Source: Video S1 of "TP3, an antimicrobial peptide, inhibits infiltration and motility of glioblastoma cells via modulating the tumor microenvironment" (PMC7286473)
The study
The authors apply tilapia piscidin 3 (TP3), a 23-residue antimicrobial peptide from Nile tilapia, to cultured human glioblastoma cell lines and test adhesion, migration, invasion and related signalling proteins.

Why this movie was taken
It is the live-cell part of the adhesion and cell-shape experiments. GBM8401 cells were plated overnight in a glass-bottomed dish and imaged with a tomographic, holographic 3D microscope (Nanolive 3D Cell Explorer). The image is interferometric and shown in grey; no fluorescent marker is described for this movie, and brightness broadly follows refractive index. Single panel, no printed clock or treatment label; scale bar 20 µm. The treatment is 10 µM TP3, with filming said to start immediately after it was added. The stated timing is one image every 15 min for 5 h, but the file has 71 frames, more than this gives, so the real interval is unsure. The text also mentions cells without TP3; whether the file includes an untreated part, and where, is unsure. The paper's structures of interest are filopodia, thin spike-like projections at the cell edge.

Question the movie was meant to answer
How do the cell edges, filopodia and attachment of GBM8401 cells behave over time in relation to TP3 addition?

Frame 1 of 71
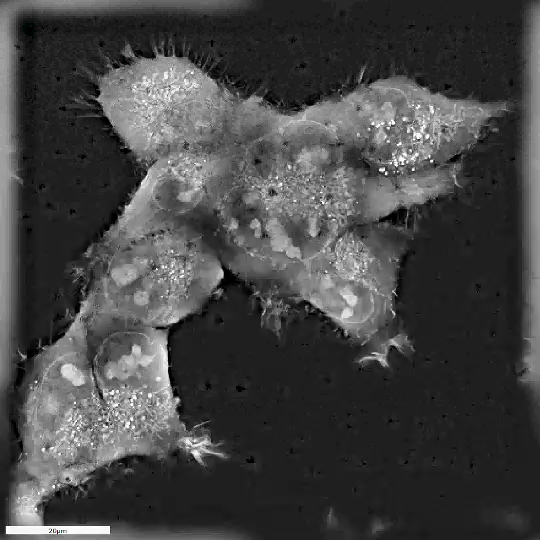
These glioblastoma cells sit as a joined island of about eight, flattened on the glass and pressed against one another, and they look intact and well attached. Refractive index supplies the contrast, so dense nucleoli stand out inside smooth nuclei ringed by a fine envelope, and a crowd of bright granules and short threads beside each nucleus is probably lipid droplets, lysosomes and mitochondria.

The cells hold the glass through integrin adhesions linked to actin. At free edges, actin polymerising in tight parallel bundles pushes out filopodia, which probe the surface and can seed new adhesions, while myosin tension pulls the edge back. Here the upper-left cell carries a dense fringe of straight spikes on its free border, and two cells on the lower side of the island end in branched tufts; these could be active filopodia or retraction fibres left stuck as an edge withdrew, which one frame cannot separate. Concave borders between anchored corners suggest contractile tension.

TP3 is an antimicrobial peptide that could disturb the plasma membrane directly or weaken adhesion and actin signalling. No cell shows blebbing, swelling or rounding, so this serves as a starting state, though whether peptide is already present is uncertain.

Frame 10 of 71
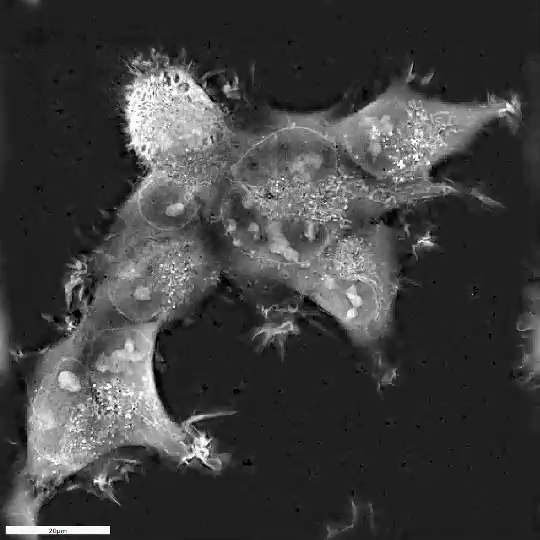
The upper-left cell gives up part of its spread area and thickens, while its neighbours stay flat and attached. It first pushes out a smooth lobe beyond its spiky border, probably a lamellipodium or bleb. The lobe then draws back into short, curled projections, and the long straight spikes on its outer side disappear. As the cell body becomes compact, its refractive signal rises, fitting more cytoplasm stacked above a smaller footprint. Dark pits near its margin are probably fluid-filled vacuoles or gaps between surface folds. A sharp border still separates it from the smaller nucleated cell beneath, and a smoother, organelle-poor area with dense spots on its inner side probably marks its own nucleus. Contractility outpacing adhesion would explain the rounding; it could be a TP3 response, and early mitotic rounding remains possible because no nuclear envelope can be followed.

Elsewhere, tufts at the island's corners keep changing shape, and the right-hand cell gains one at its tip. This favours active actin protrusions over purely passive retraction fibres. Deeper concave edges between the lower corners suggest continuing tension against firm anchors, and intact nuclear outlines argue against general lysis.

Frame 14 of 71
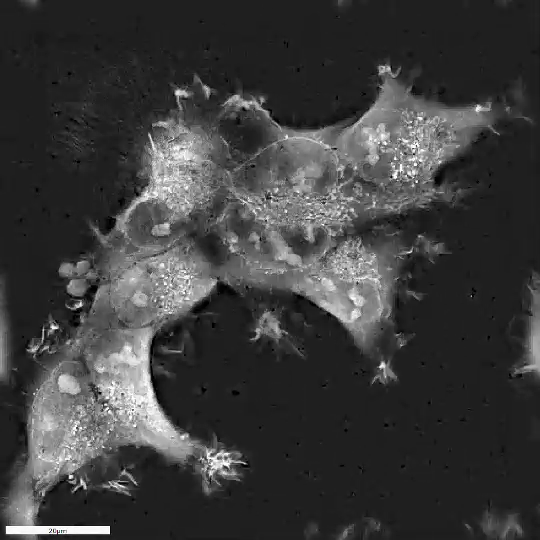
The upper-left cell rounds up and leaves the imaged layer, the clearest loss of attachment so far. Its dense mound stays separated from the nucleated cell beneath by a border, sheds small blebs at its flank, turns fuzzy and shrinks. About two-thirds of its refractive signal is gone by the end of the interval, and its neighbours gain far too little to have absorbed it. Faint interference fringes over the vacated glass fit a rounded body now lying above the sharp plane, still partly held by a few fibres. In other adherent cells, partial loss of adhesion triggers actomyosin remodelling of the cortex that promotes further detachment and rounding (PMC10165398). TP3 could start this, but mitotic rounding or early death could too; no chromosome plate or daughters are visible.

The neighbouring central cell probably occupies the freed edge with a thin lamella, its low-signal sheet rimmed by bright ruffles that are probably rich in actin. Adhesion and protrusion therefore still work locally.

On the outer left flank, a spiky patch swells into a smooth lobe and then a cluster of roughly 3–4 µm spheres. These look like blebs, in which pressure pushes membrane away from a weakened cortex. Nearby nuclei stay intact, so death of that cell is not shown. The right-hand cells pull in slender processes while other tufts persist.

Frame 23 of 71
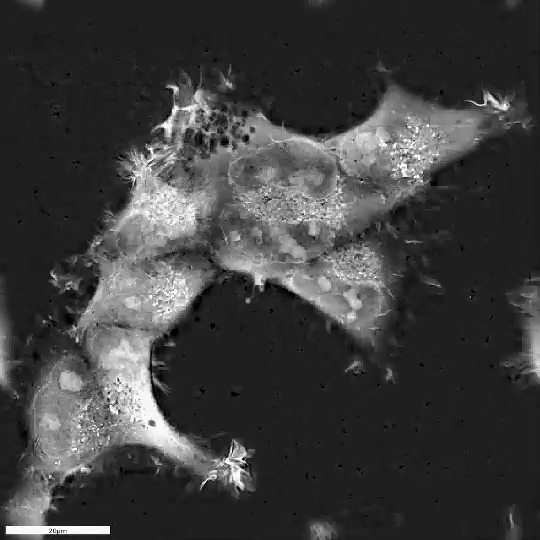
The upper-left cell does not come back: the fringes above its former site fade early in the interval, and no daughters resettle there. It has probably detached, although its departure is not seen and part of it may lie over its neighbours. The nucleated cell that sat beneath it now forms the island's upper-left corner. Its granule-rich cytoplasm thickens and spreads into the gap, and straight, branching spikes grow on its new free edge, so it can still bundle actin and protrude.

The thin sheet of the central cell, which also advances into the vacated place, takes in fluid. A few dark spots become a crowded cluster, each about 1.5-2 µm wide. Their low refractive index and position behind ruffles suggest macropinosomes, made when actin-driven folds close around medium, although membrane injury or TP3-induced vacuolation remains possible. The lower cell supports uptake: a similar vacuole appears in its process behind the ruffling tip, then travels toward the cell body.

The flank blebs merge or shrink to one sphere, then give way to a spiky tuft, consistent with cortex repair rather than death. Protrusions still turn over unevenly: the tuft in the island's concavity is drawn into the border and the lower-right corner recedes, while the right-hand tip gains a brush.

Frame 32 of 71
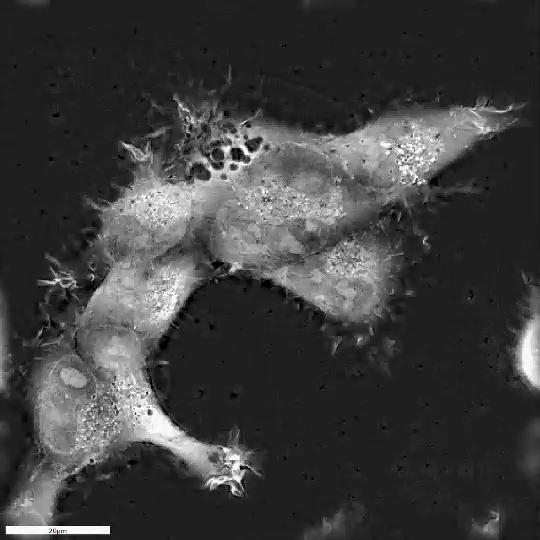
The vacuolated sheet merges its fluid compartments and draws them inward. Many small vacuoles give way to fewer, partly irregular ones, the largest about 3 µm wide, now crowded beside the nuclei in dense cytoplasm, while the sheet's outer zone thins to a ragged mesh and spikes. Inward travel and probable fusion fit maturing macropinosomes. Their enlargement rather than shrinkage suggests fluid uptake outpaces its recycling; TP3-induced vacuolation could look the same.

The lower cell strengthens the uptake reading: rounded, low-index compartments form inside its ruffling tip, and more vacuoles collect near its organelles.

The right-hand cells reshape without detaching. The uppermost loses its pointed corner as its concave border straightens, and its tip draws into a tapering process. The one below blunts its sharp corner, leaving a fringe that probably mixes retraction fibres with filopodia. Several nuclear outlines blur, but cell thickening or a focus change could explain this; a sharp nucleus persists at lower left, with no general lysis.

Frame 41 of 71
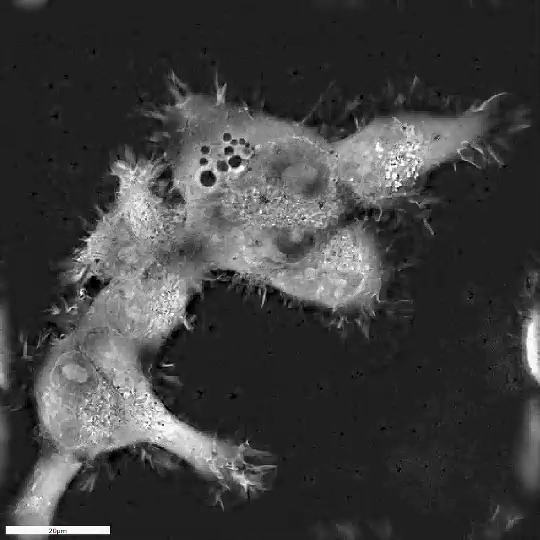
The central cell repairs its ragged outer sheet and begins clearing the swallowed fluid. Long, curved ruffles first sweep beyond the edge, then smooth cytoplasm fills the mesh behind them and ends in spiky corners. Its vacuoles fall to about ten, mostly round, with the largest still near 3 µm, so uptake no longer outpaces removal. Fusion and fluid loss probably both contribute. The lower cell also loses most of its visible vacuoles, which favours reversible macropinocytosis over progressive TP3 membrane injury.

The upper-left cell pushes a ruffled horn outward and its granule-rich cytoplasm follows, while a narrow gap remains beside the central cell. The lower cell trades its compact ruffle for a fan of straight spikes, suggesting a shift from branched to bundled actin.

The lower-right cell rounds its corner and draws inward; spikes there may be retraction fibres. Fine spikes now fringe more of the island, yet every cell stays attached, and sharp nuclei argue against lysis.

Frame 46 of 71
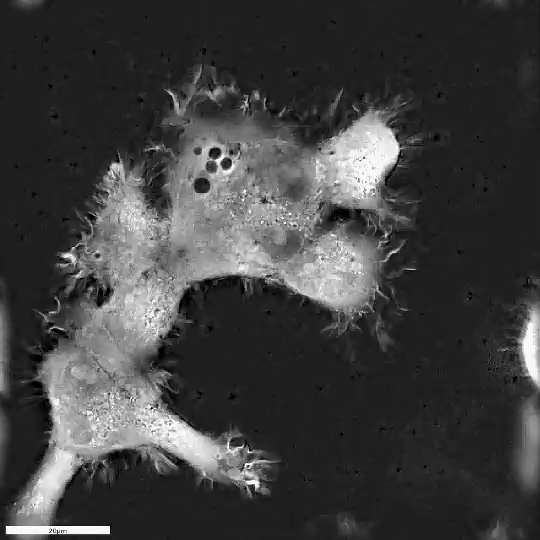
The uppermost right-hand cell loses its distal grip and recoils toward its neighbours. Its long process holds through the first part of the interval, then narrows to a spike. Between two consecutive frames most of it collapses, and the tip ends about 20 µm back. A slow hold followed by sudden release suggests that actomyosin tension overcame a few remaining integrin anchors. The withdrawn cytoplasm piles into a smooth, bulging cap, and refractive signal rises as the cell thickens over a smaller footprint. Few fibres remain along the vacated path, so most adhesions there probably let go. Weakened adhesion after TP3 could explain this, but so could ordinary tail retraction or early rounding; the cell still joins the central cell and keeps spikes.

The central cell consolidates its swallowed fluid more than it clears it: about ten vacuoles become six or so, but several mid-sized ones grow past 2 µm, the largest stays near 3 µm, and their total cross-section barely falls. Fusion probably does most of this. Its upper sheet thins again behind curled ruffles. The lower-left cell's rounded outer flank draws into an angular, spiky border, suggesting contraction between anchors. The lower process keeps its finger-like tuft, so the loss of grip is local.

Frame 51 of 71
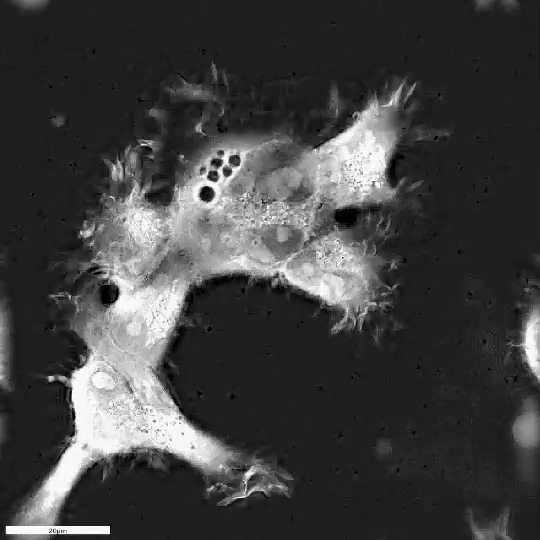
The island contracts over much of its border, and cells thicken as they give up footprint. The lower-left cell shows it best: its outer flank moves in about 5 µm, its inner border tightens into a smooth curve, and most spikes on both sides go. Its refractive signal climbs steadily as cytoplasm probably piles up, while its nucleus and nucleolus stay sharp, so this looks like actomyosin shortening rather than lysis. The upper-left cell draws in its horn, and the gap between it and the cell below widens, which suggests tension pulling on their contact.

The central cell withdraws its upper sheet about 6 µm, leaving ragged strands that are probably retraction fibres mixed with ruffles. Its vacuoles number about seven, so clearance has stalled.

Adhesion is not lost everywhere. The recoiled right-hand cell re-extends a pointed, spiky corner, which weakens the early-rounding idea, and the lower process spreads its tuft into a ruffled fan. TP3 could favour this contraction, but ordinary retraction cycles remain possible.

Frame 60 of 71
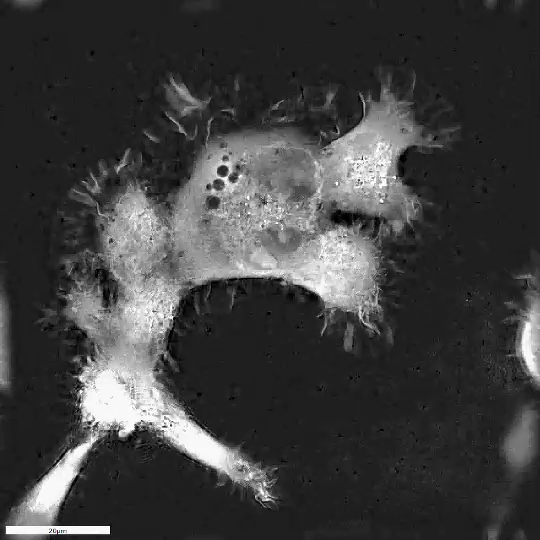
The island keeps contracting, and the lower-left cell now compacts abruptly. Early in the interval its refractive signal saturates and its sharp nucleus disappears from view; the body then shrinks to a mound roughly 12 µm wide, exposing more of the neighbour beside it. Short knobs at its lower border are probably blebs, pushed out by cortical pressure. Strong actomyosin contraction with weakening adhesion fits best. Mitotic rounding or early death remains possible, because the thick body hides its nucleus.

The upper-left and lower-right cells also become narrower, domed bodies. Straight spikes remain where their edges had spread, so many are now probably retraction fibres rather than new filopodia.

The central cell still tries to spread: a long, thin ruffle bows beyond its upper edge, then folds back and breaks up, leaving isolated strands. Protrusion therefore works, but its new edge does not hold. Its largest vacuole narrows only slightly, to about 2.5-2.8 µm, and the total vacuole cross-section stays much the same, so fluid clearance remains stalled. The lower process collapses its fan into a narrow spiky tip yet stays anchored, and the uppermost right-hand cell keeps two spiky corners.

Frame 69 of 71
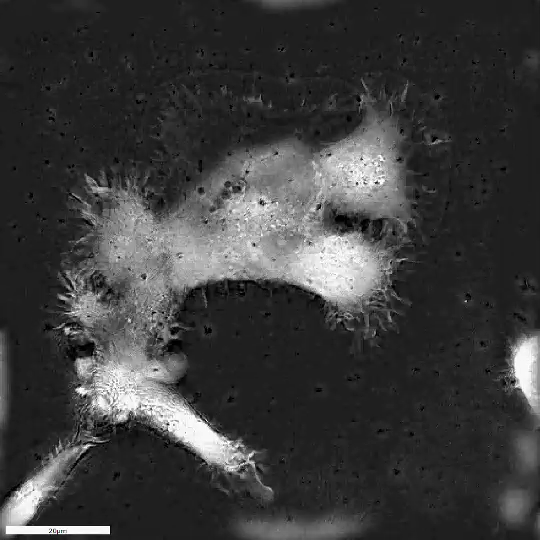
The lower-left cell now blebs vigorously, which supports reading its earlier knobs as blebs. A smooth lobe about 6 µm wide balloons from its outer flank and is largely gone or smaller one frame later, while blebs on its inner side come and go before a larger one swells there. Contraction probably raises internal pressure, pushing membrane off a weakened cortex; the turnover suggests some are still repaired. Early apoptosis also blebs this way, so survival is unclear, and no division is visible. The long process running from the mound out of view thins at its junction to fine strands, so that connection is probably being pulled apart.

The central cell draws its upper flank inward by 4–6 µm, and its abandoned strands fade to a faint row of short spikes along the former border, probably leftover adhesions and retraction fibres on the glass. Late in the interval its vacuoles look smaller just as nuclei blur, which fits a change of imaged plane as well as fluid loss. The lower-right cell domes further, and its upper neighbour pulls in its outer corner.

Attachment persists in the rest of the island: short spikes crowd the upper-left border, and the lower process flattens a new lobe at its tip. TP3 remains a possible, untested cause.

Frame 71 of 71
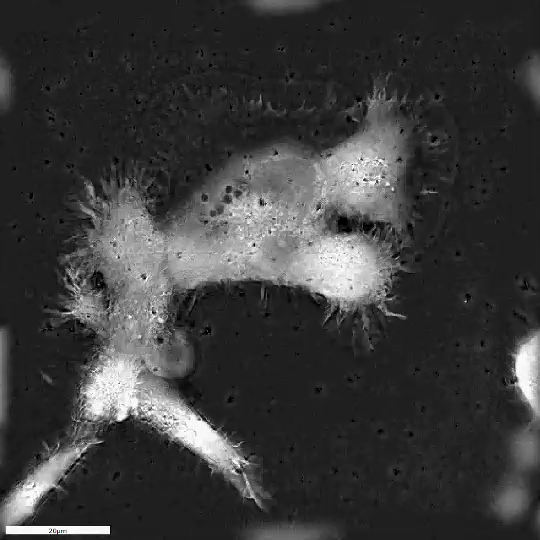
The lower-left cell keeps its pressure-driven blebbing while its body stays a compact, rough-surfaced mound. The larger bleb on its outer flank is gone within one frame, but the inner one swells from about 6 to 9 µm and then holds its size. Blebs are thought to retract when a new cortex reforms inside them and pulls the membrane back (PMC4632591), so this one is probably repaired slowly or still being filled. The cell remains refractile rather than emptying, which argues against lysis but cannot exclude early apoptosis.

The central cell keeps about five clear, round vacuoles, 1–1.5 µm wide, and smooth nuclei, so neither fluid uptake nor clearance changes visibly here.

The lower process draws its flat lobe into narrow spikes, and straight fibres persist around the contracted borders. The recording therefore ends with most cells less spread but still attached; without an identified control, it cannot assign that contraction to TP3.

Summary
These glioblastoma cells hold the glass through adhesions while actin pushes their edges out and actomyosin tension pulls them in; over the movie, the balance shifts toward contraction. The time per frame is uncertain: 71 frames span about 17.5 h at 15 min each, or 5 h at about 4.3 min. At frame 1 the island is flat, with sharp nuclei and spiky free borders. By frame 10 the upper-left cell has rounded into a dense mound; by frames 14–17 it leaves the imaged layer and does not return. Its neighbours move into the gap by frame 23 with new spikes and ruffles. The central cell's sheet there fills with vacuoles, which become fewer and larger by frame 32 and number about ten by frame 41. The uppermost right-hand cell recoils about 20 µm by frame 46, then re-extends a corner. From frame 51 contraction spreads, and by frame 60 the lower-left cell is a dense mound. It blebs through frames 69–71, while the remaining island stays attached but covers less glass.

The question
The movie answers this partly. Cell edges cycle between spreading and withdrawal, then mostly lose ground (frames 1, 23, 41, 60, 71). Filopodia-like spikes do not simply disappear: they are lost with the rounding cell and built anew on its neighbours, fringe more of the island by frame 41, and remain around contracted borders at frame 71. Many late spikes are probably retraction fibres, which label-free images cannot reliably separate from filopodia. Attachment fails for one cell, the upper-left one, which probably detached by frames 14–17, though it is not seen floating away; it weakens locally elsewhere, most clearly in the frame 46 recoil. Without a marked addition time or identified untreated control, the movie cannot show that TP3 caused these changes.

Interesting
First, the vacuoles that form behind ruffles, travel inward, enlarge and become fewer (frames 23–41) could be macropinosomes. Their total area rises until about frame 32, falls by frame 41, then stays nearly level to frame 61. I am moderately sure; peptide-induced vacuolation remains possible. Fluorescent dextran uptake, with a macropinocytosis inhibitor such as EIPA and matched untreated cells, would test this.

Second, the central cell appears to hold two nuclei around one organelle region, with no clear boundary between them (frames 23, 60). This could mean failed cytokinesis or cell fusion, probably before filming. My confidence is low to moderate, because two overlapping cells could look alike. Membrane and DNA labels would decide.

Third, two cells of the island round into dense mounds at very different times: the upper-left one early (frames 7–14), then lost from view, and the lower-left one late (frames 52–60), with a bleb about 9 µm wide persisting beside it. The others keep vacuoles and protrusions. Cells may differ in adhesion, cortical strength or peptide exposure, or these may be entering mitosis or apoptosis. I am confident of both compactions, less so of the first cell's fate, the bleb's parent cell and the cause. Labelled TP3, an actin reporter, a DNA label, a caspase sensor and a membrane-permeability dye would separate these.

